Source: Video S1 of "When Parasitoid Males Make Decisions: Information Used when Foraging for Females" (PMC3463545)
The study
The authors film male Asobara tabida, a parasitoid wasp of Drosophila larvae, on small experimental patches in Petri dishes, and test which information affects how long a male stays on a patch of females.

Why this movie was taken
It documents how a patch is prepared. To keep the number of females constant, virgin females (3 to 6 days old, strain from Avignon, France) are tethered. An alcohol-rinsed human hair is inserted in a thin agar-nipagine layer before it sets, and its other end is glued to the fore right leg of a female anaesthetised beforehand. Hair length sets the radius of the patch (diameter given as 4 cm); a finished patch holds two females. The movie is a single colour view of one female, with no fluorescent marker or genetic label. No clock or scale bar is visible in the two frames seen, and the frame interval is not stated. Many frames are repeats (about 365 distinct of 2589). The blue band in the frames is not explained.

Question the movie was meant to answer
How is a female attached to the hair, and what posture and movements, if any, does she show during the filming?

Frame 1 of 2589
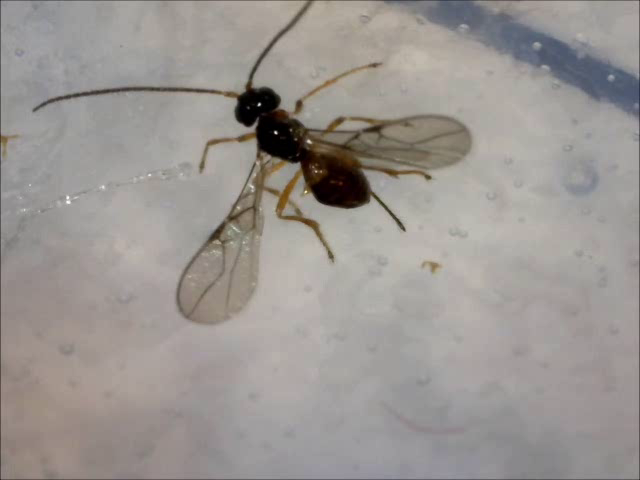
The system is a female *Asobara tabida*, the braconid wasp that a searching male must find. Her paired antennae carry most of her smell and touch sensors, thoracic muscles drive six legs and two pairs of wings, and the dark rod projecting from her abdomen tip is the ovipositor, with which females of this species probe for and parasitise *Drosophila* larvae. In parasitoid wasps generally, virgin females can attract males with volatile or surface chemicals, and unfertilised eggs become sons, so mating determines whether she can produce daughters. The study asks which information governs how long males stay on a patch; tethering holds the number of females constant while leaving each one some freedom to move.

She is probably still anaesthetised. Her wings are spread unevenly away from the body instead of folded over the abdomen as in a resting wasp, and her legs are splayed on the agar with the antennae stretched forward. A single frame cannot separate immobility from a pause, however. Seen apparently from above, her right foreleg, the intended attachment point, reaches out beside the head with no hair or glue resolvable on it. The glistening track beside her opposite foreleg lies in the agar and shows no link to her, so attachment is not yet demonstrated.

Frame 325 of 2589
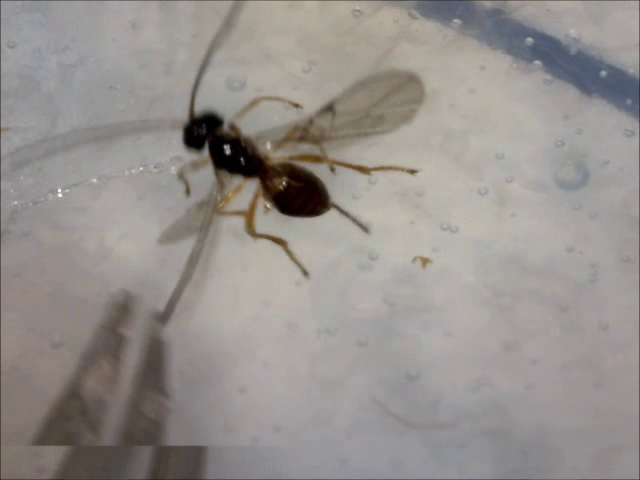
The female is being positioned for tethering and behaves as a limp body, which strengthens the reading that she is anaesthetised. Forceps first push the foreleg beside the glistening track outward, and it stays extended toward the track's end after they withdraw, later bending back partway. They then grip the wing on that side and drag her toward the track, lifting the front of her body so that one antenna blurs out of focus. She shows no wingbeat or walking. The far foreleg bends and a far hindleg straightens, probably passively as her body shifts, though a weak reflex cannot be excluded.

The pulled forewing turns edge-on and a second blade, probably the hindwing, appears apart from it; in Hymenoptera, small hooks normally couple the two.

My earlier note probably picked the wrong foreleg and dismissed the track too soon: it may be the hair with glue, and this leg the intended attachment point, although a firm bond is not yet visible.

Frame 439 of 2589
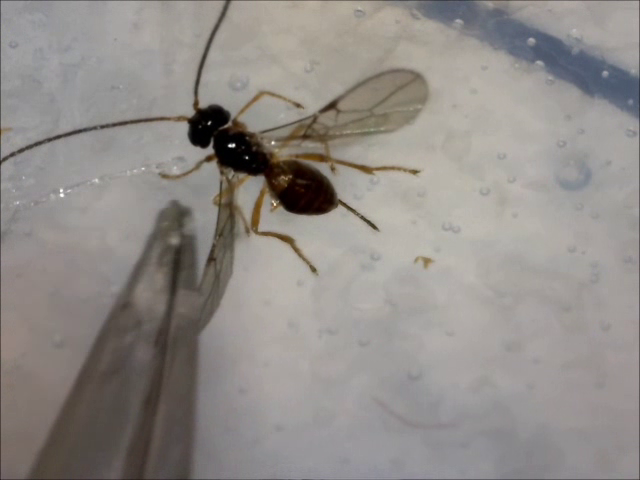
The female is still a limp body under manipulation, and the foreleg beside the glistening track is again the target. Once the forceps free her wing, the front of her body settles and the lifted antenna comes back into focus along the agar. The forceps then close beside the bent foreleg and push its foot outward. The leg stays extended close to the track's end after they back off, and they finish against the wing.

She shows no wingbeat, step or withdrawal despite contact with the leg, consistent with anaesthesia. In other small insects, passive muscle and joint forces outweigh gravity and can hold a leg where it is put; moist agar or glue may also be holding this foot. It bent back after an earlier push, so a bond remains unproven.

If we see her from above, this is her left foreleg, not the stated right, unless the image is mirrored; my reassignment of the attachment leg rests on the handling alone.

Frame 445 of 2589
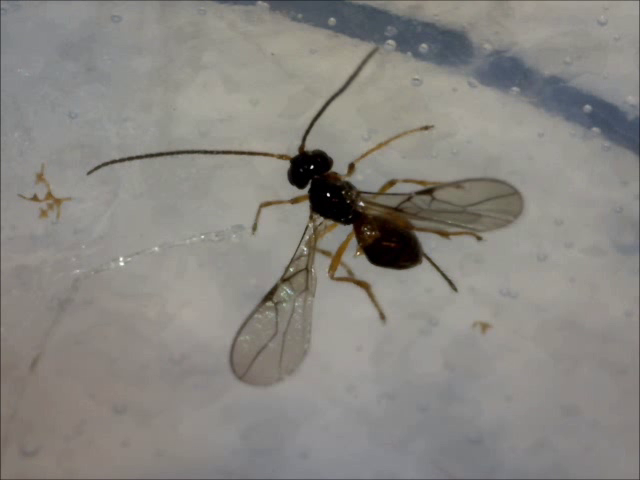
The female is now lying untouched in the pose she had in the first frame, so the film has jumped back to before the handling and nothing has happened to her between the two views. The near foreleg bends so that its foot points down just short of the glistening track's end, the far foreleg stretches outward, and the forewing lies flat. Foot, far legs, abdomen, wing and track all stand in the same relation to each other as at the opening, which a limp animal moved about by forceps would not regain by chance.

The foot's separation from the track therefore says nothing about whether the earlier pushes held it there, and the flat forewing is not a recovery from handling. It is simply how she lay before anyone touched her.

With forceps absent she keeps both wings spread and her legs splayed, consistent with anaesthesia. This untouched pose is the baseline against which the handling has to be judged.

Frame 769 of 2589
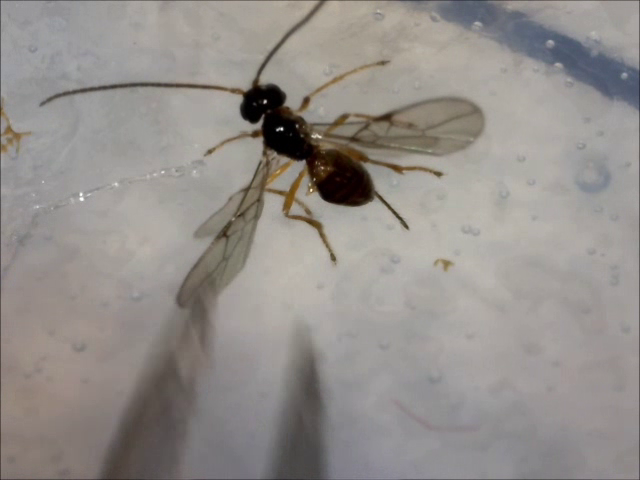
The female first lies untouched and motionless, with neither antenna nor leg moving for a long stretch while no forceps are near. The view then shifts, her foot, wings and the track moving together, so the dish or camera moved and she did not. Her stillness without any restraint is better evidence of anaesthesia than her limpness under the forceps.

The handling that follows is not a second attempt. It is the same footage already described, shown again: the foreleg beside the track is pushed outward, holds its pose, draws in partway, and the forceps then take the wing. Each step matches the first showing, so this repeat cannot count as another trial of whether the foot sticks or whether the wing recoils.

The one drawing-in of the leg remains probably passive recoil at its joints, with a weak reflex possible. The forewing is again seen turning to a narrow blade with a second blade, probably the hindwing, beside it. She shows no wingbeat or escape.

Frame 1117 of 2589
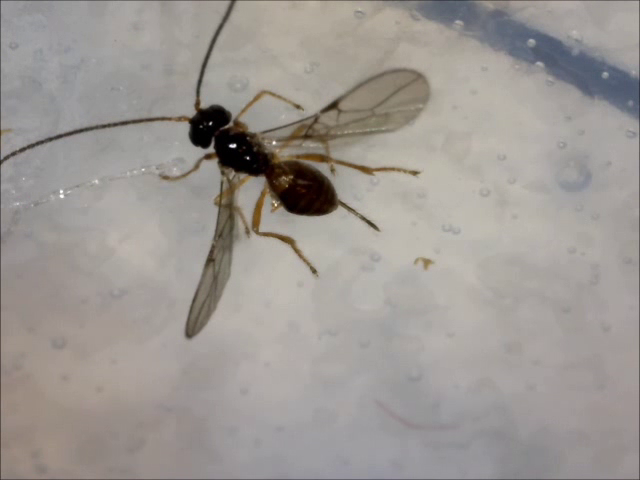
The female is left lying with her near foreleg across the end of the glistening track, which is the pose needed for gluing. Most of the handling before this is the earlier footage continuing to repeat: she is dragged toward the track by the wing, one antenna briefly blurs, and the forceps lay the foot outward. What is new comes after the forceps finish against her wing. They open, draw back and leave the view, and she then stays motionless.

Her foot holds beside the glassy drop at the track's end throughout. Adhesion would explain this, but limp joints or moist agar would explain it equally, and nothing pulls on the leg to test a bond.

Her far foreleg, straight before the drag, stays bent, probably because her body was shifted over it. The handled forewing stays turned edge-on after release, perhaps held by damp agar or twisted at its hinge. Without forceps near, neither antennae nor legs move, so continued anaesthesia still fits best.

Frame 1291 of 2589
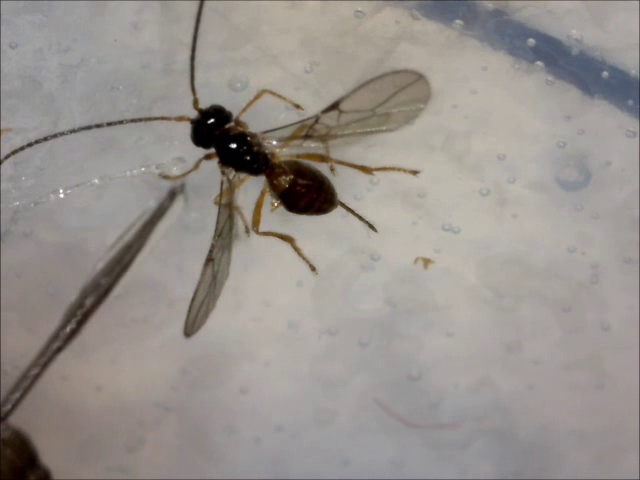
The female makes her first small movements with no tool in view, which may mean the anaesthetic is beginning to lighten. After a long stillness the near antenna lifts slightly, stays up and later sinks back, while the far antenna swings steadily toward its partner and straightens. Her head turns a little with them. In insects, muscles in the head and antennal base drive antennal movement, and an antenna that rises, holds and returns is harder to explain by passive sagging than a single swing.

The agar landmarks hold still, so the dish was not jolted. Only afterwards does a slender tool enter and come to rest beside her near foot, so it is unlikely to have caused the movement. The antennal tips lie at or beyond the edge of view, however, and a touch or air current there cannot be excluded.

Her near foot stays at the end of the glistening track, her legs take no step, and the twisted forewing has not recoiled. She is still essentially limp, and the bond remains untested.

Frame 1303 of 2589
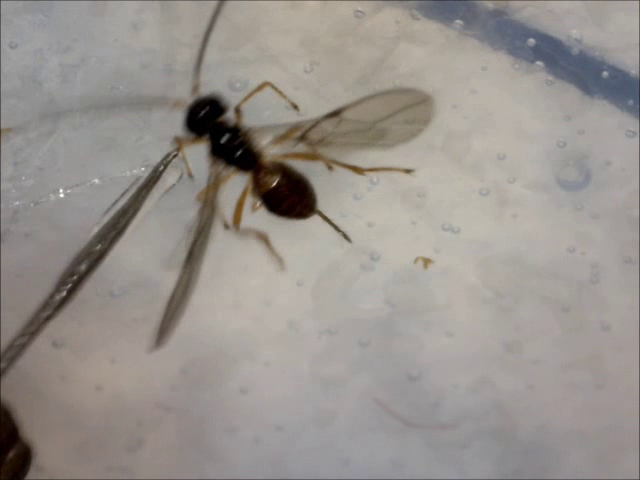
The female still moves as one limp body, now swung and partly lifted by the foreleg beside the track instead of by her wing, in what is probably the gluing step. A slender tool first catches that leg and folds its outer part back, so the foot turns from the track's end toward her own wing, and a glassy strand, possibly glue, shows beside the tool's tip. Her abdomen and ovipositor then swing toward the tool while her antennae, near hindfoot and near wing blur, probably lifted out of focus. The other legs largely keep their bends, and she neither steps nor beats her wings.

She therefore shows no clear response to a direct pull on a leg. If the earlier antennal movement was muscular, her leg circuits were still suppressed while the antennae had begun to stir.

The foot's earlier hold was not a firm bond, because it leaves the track's end readily. My suggestion that damp agar pinned her twisted forewing is also weakened: the wing now swings with her yet stays edge-on, so the twist may lie at its hinge or in how her body is tilted.

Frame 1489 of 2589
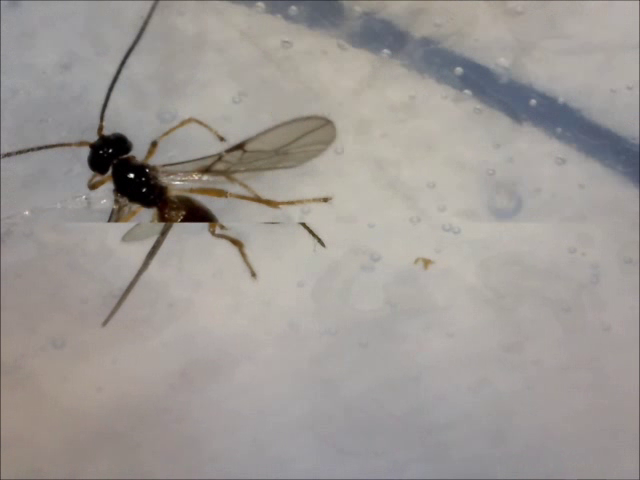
The female has come to rest, still limp, with her thorax now against the end of the glistening track. The slender tool presses into a bright, wet-looking mass where her folded foreleg meets the track, then withdraws, which is probably the moment glue and leg are brought together. Her whole body ends slightly nearer the track relative to the agar debris, so she was pulled there rather than walking. Her near foreleg is folded tightly beside the head, its foot no longer stretched along the track, and nothing tests a bond.

Once the tool is gone, her legs and abdomen hold their poses but her antennae do not. Bent down by the handling, the near one swings back up and then keeps rising slowly for well over a hundred frames, while the far one settles sooner. So slow and one-way a drift fits elastic recoil at the antennal base at least as well as returning muscle tone.

Her near hindwing lies flat apart from the edge-on forewing, which supports uncoupled hooks. Her abdomen is not severed at the end: one frame merges two views, and her forebody shifts together with the agar bubbles.

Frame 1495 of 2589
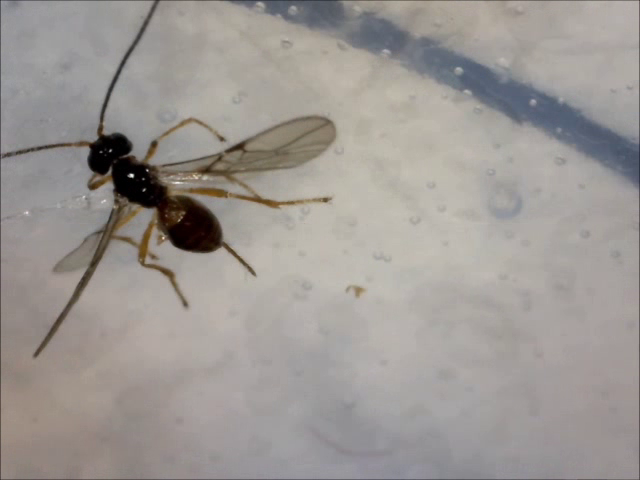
The female has not moved; she is still lying limp where she was left. Her wingtip, near hindfoot and ovipositor tip all shift by about the same amount as the debris on the agar, so the dish or camera moved, not her body.

Her abdomen, now shown whole, is rounded and the ovipositor extends straight behind it with no visible probing. The near midleg and hindleg stay bent on the agar, the flat hindwing lies apart from the edge-on forewing, and both antennae keep their pose. With no forceps touching her, this unsupported stillness agrees with continued anaesthesia, although so short an interval cannot rule out a pause.

The other legs can now be traced away from the glistening track, which leaves the folded near foreleg or the thorax beside its base as the likeliest contact. The glassy patch there may be glue, but nothing pulls on it, so a bond is still unproven.

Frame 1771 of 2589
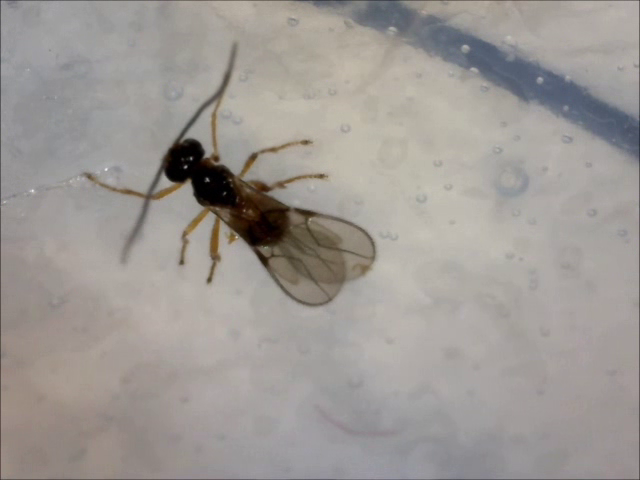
The female regains control of her body in full view, while the forceps are still on her. They first turn her near forewing flat and tug it, and she swings limply. On the next grip her far wing folds backward, the near antenna sweeps from ahead of her to beside the forceps, and the far antenna curls. Her near foreleg unfolds from beside the head and reaches along the glistening track. She then twists in a blur as the forceps let go, sets her legs under her and folds both wings over her abdomen.

The agar landmarks stay fixed throughout, so this is one continuous shot: about 60 frames separate the first independent wing and antennal movements from a standing posture. Forceps tugging accounts for some of the turning, but not for antennae and limbs moving separately, nor for wings folding after release. The tug itself may have helped to rouse her.

Her near forefoot stays at the track's end beside the glassy drop while her body turns and settles, a first hint that it is attached, though she does not visibly strain against it. The folded wings overlap normally, so handling left no obvious lasting twist. Afterwards she sweeps one antenna across the tethering foreleg, probably sampling her surroundings. The leg still appears to be her left, if the view is unmirrored.

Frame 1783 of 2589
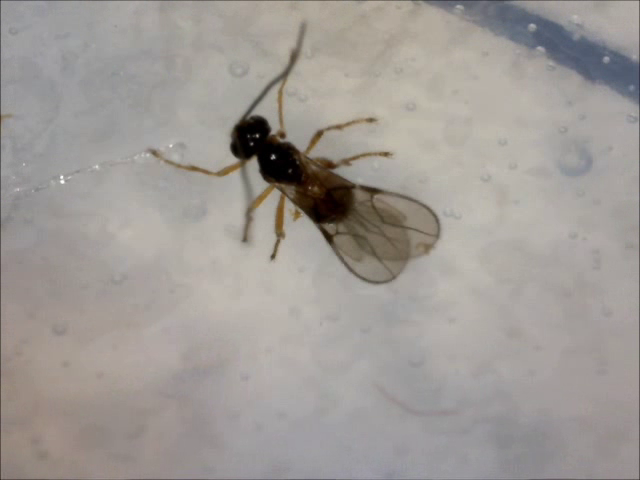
The recovered female stays planted and moves one antenna independently of the other. The near antenna, which had reached forward across the tethering foreleg, now bends back under the head and ends close to the near midleg's foot, while its partner keeps its outstretched pose. In insects, muscles in the head and first antennal segment can swing each antenna separately, so this one-sided sweep strengthens the case that she is awake. It probably samples the air or the agar beside her; no leg is seen drawing along the antenna, so grooming is not shown.

Her body, feet and folded wings shift by about the same amount as the agar bubbles, so the dish or camera moved and she took no step. The brief smear over her abdomen and wings fits that jolt or a blend of two views, and is not evidence of wingbeats. Her near forefoot remains at the track's end, consistent with tethering, but without pulling she leaves the bond untested.

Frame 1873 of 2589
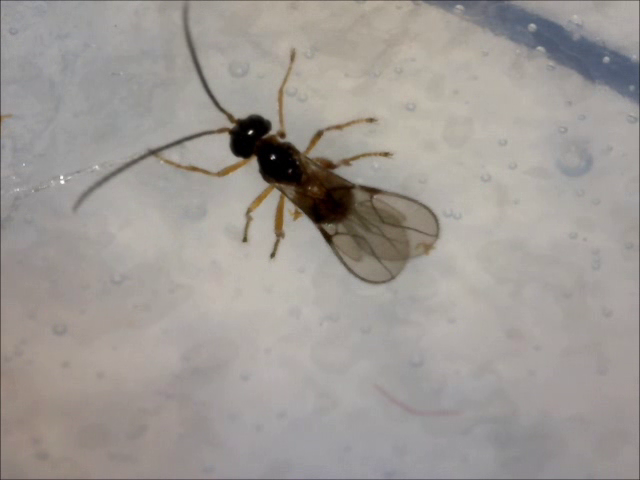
The awake female brings both antennae forward, first one and then the other, while the rest of her body stays planted. The near antenna swings out from under her head, past the midleg and across the tethering foreleg, until it lies over the foot and glistening track. The far antenna holds its pose through most of this sweep, then swings forward quickly near the end, leaving the pair spread ahead of her. Both antennal bases come into view and the head outline changes, so neck muscles have probably tilted the head upward too.

This coordinated movement, with no forceps near, rules out passive sagging and confirms recovery. Spreading the antennae probably widens the area she samples for odour and touch; contact with the hair cannot be judged from above.

Her feet and folded wings keep their places, and the near forefoot stays at the track's end. She makes no visible pull, so the bond remains untested.

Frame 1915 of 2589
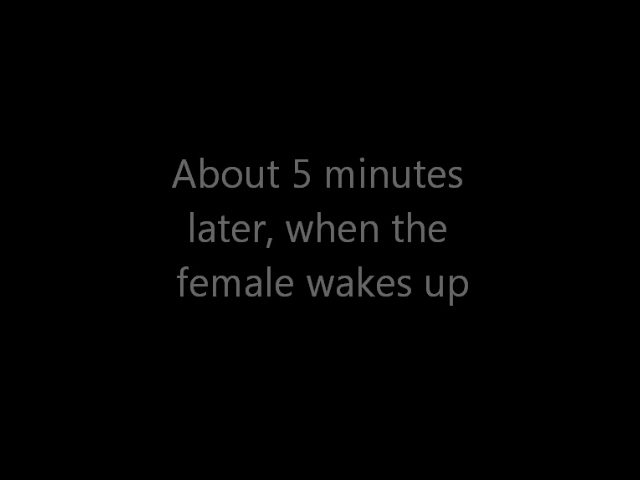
The female holds her stance until the scene ends, feet and folded wings in place and the near antenna shifting slightly at most, and a title then announces "About 5 minutes later, when the female wakes up". The authors therefore place her waking after an interval we are not shown.

She has already righted herself, folded her wings and swept her antennae on film, so the title's "wakes up" probably means full activity such as walking, with posture and antennal control returning first. Alternatively, the five minutes may be counted from gluing, so the title does not settle how awake she was. The anaesthetic is not named; recovery within minutes would suit a quickly cleared gas such as carbon dioxide, but that is a guess. In *Drosophila*, climbing can stay impaired long after carbon dioxide exposure (PMC4609961), so standing again need not mean full motor recovery.

Partial anaesthesia could also explain why she has not pulled on the foreleg, so her stillness says little about the bond. Walking against the hair would be the real test.

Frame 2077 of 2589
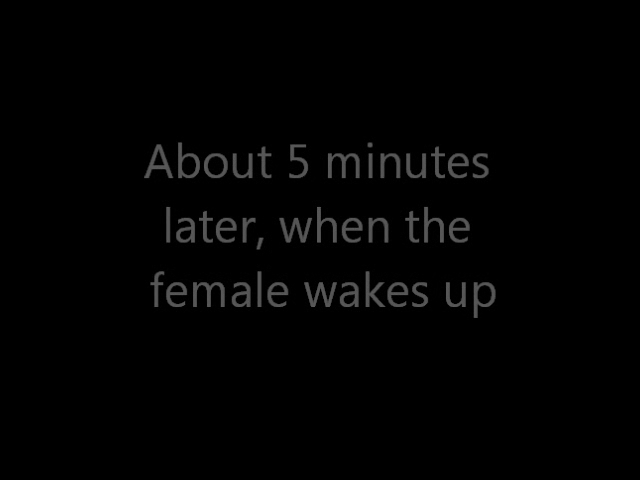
The female is out of view for this whole interval: only the title announcing her waking about five minutes later is shown, so nothing new can be said about her posture, movement or bond to the hair. The time the title occupies on film is not a measure of her recovery, which takes place unseen.

During the skipped minutes, her nervous system is probably clearing the anaesthetic and regaining leg coordination, while any glue on her foreleg has time to set. Those two processes would overlap, so a tether that holds later need not have been firm when the antennae were sweeping. When she reappears, steps by her free legs would show that walking has returned, and a foreleg drawn taut against the hair while her body pulls away would be the first direct evidence of a bond.

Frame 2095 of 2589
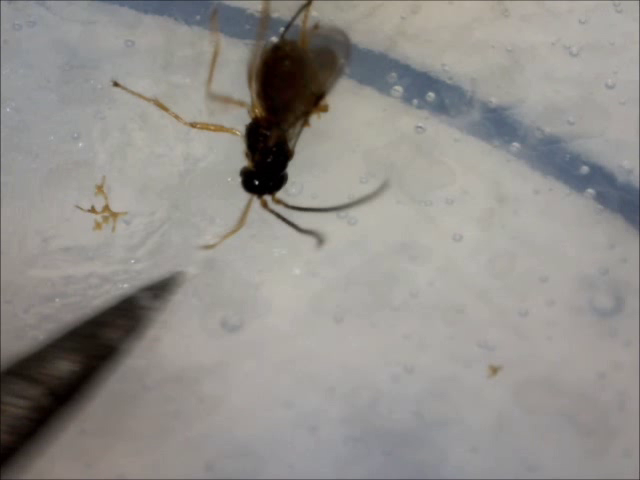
The female is back in view, now probably supporting and bracing herself instead of lying limp, though only one live frame follows the title, so no step or pull can be reported yet. Her wings lie back along the abdomen, one leg is stretched well out to the side, and a hindleg reaches rearward. Both antennae are swung toward her other side, one curved and one bent near its tip. Muscle tone would explain this pose, but blur at the antennal tips, hindleg and abdomen could be movement or parts raised out of focus.

One foreleg reaches forward past her head toward the disturbed agar and stops just short of the forceps tip. This is where a tethered leg would be, but the leg is bent, not taut, and no hair is resolvable, so the bond remains untested.

The foreleg emerges from beneath her head, so its base is hidden and this frame cannot show which side it belongs to. It need not be the right foreleg the authors name: the left one, which lay at the hair before the title, could cross under her head to the same place.

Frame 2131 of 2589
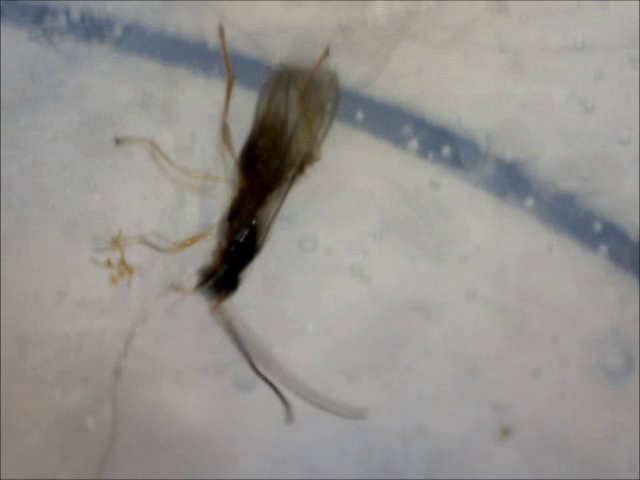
The female is awake and walking, though one forefoot stays pinned. Some early movement coincides with the forceps near that foot, but after they leave her body keeps advancing relative to the agar debris and a leg on the debris side steps forward beside it. That step needs muscle drive and leg coordination, so the anaesthetic has largely worn off. Both antennae sweep from her far side to ahead of her, probably sampling the new ground, and her wings first swing aside, baring her abdomen, then settle back over it.

The hair is now resolvable as a beaded thread ending at the forefoot, with a glassy drop, probably glue, beside the curved foot, the same arrangement as before the title. Three other legs now show on the debris side, her right, so the tethered one is probably her left foreleg crossing beneath her head. Her foot keeps its place as her head comes closer and the leg folds.

This is the best evidence yet of a bond, unlike the foot that slid away earlier. She moves toward the anchor, however, so the hair is not loaded and its strength is untested; a normally planted foot would look similar for one step.

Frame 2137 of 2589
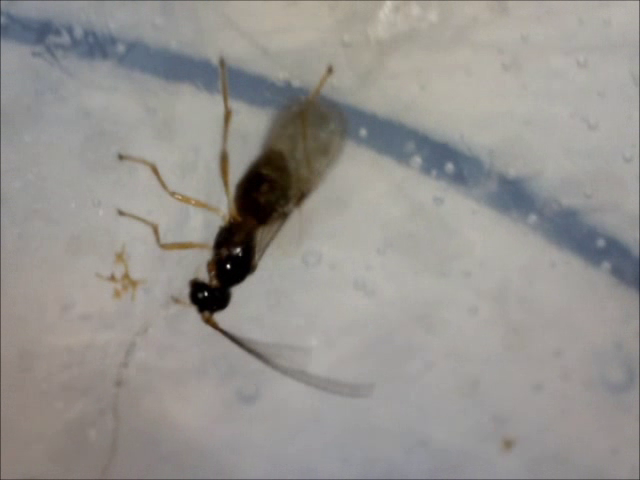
The awake female keeps repositioning herself around a fixed forefoot. Measured against the bubbles and debris, which also shift as the dish or camera moves, one of her outer legs comes forward, while the leg beside the debris lifts and sets its foot farther back. Legs moving in opposite directions, with no forceps near, need active muscle and fit stepping in place or turning, not being dragged. Both antennae swing together a little farther toward her left, probably sampling that side, and her head and thorax now show as separate parts, although sharper focus accounts for some of this.

Her forefoot stays by the end of the hair through these steps, which adds modestly to the evidence for a bond, but the leg is still folded beneath her head and never drawn taut.

Four legs show on this side. Three are her own right fore-, mid- and hindlegs, so the fourth, with its foot at the hair, is most likely the left foreleg crossing under her head. That fits the leg laid at the hair while she was anaesthetised.

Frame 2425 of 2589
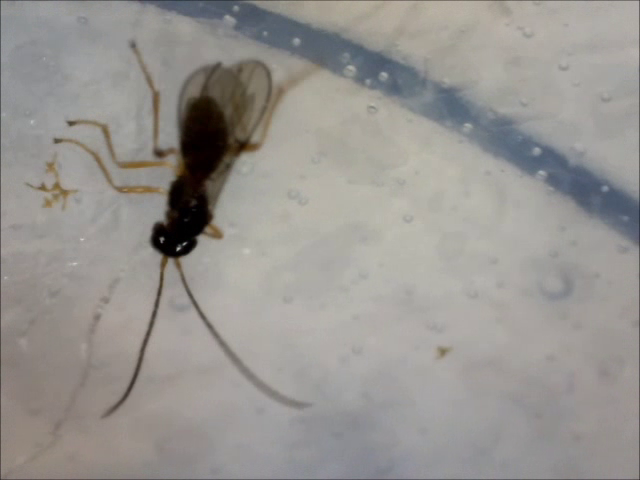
The awake female walks and turns with the hair's end travelling on her left forefoot, so she now behaves as a tethered animal. With no forceps near, she steps and turns until her left foreleg comes into view beside her head, curling forward so that its foot meets the thin end of the hair. The forceps then press in beside her head, her wings flick open and her body is pushed aside. She backs off, and that foreleg is drawn out beneath her head toward the hair, its foot still lying beside the glassy drop.

The drop then leaves its place with the foot. Measured against the agar debris, foot and drop start beside it and end about two head widths away, and part of that shift happens while the forceps are clear of them. A foot merely resting there would have left the drop behind, so glue on the foot is now well supported, and the hair is evidently loose enough in the agar to swing. Her pivot is therefore around hair plus leg rather than around a fixed point.

The authors name the fore right leg; seen from above this one is her left, unless the film is mirrored. By the end the foot is hidden under her head while her right legs stand free.

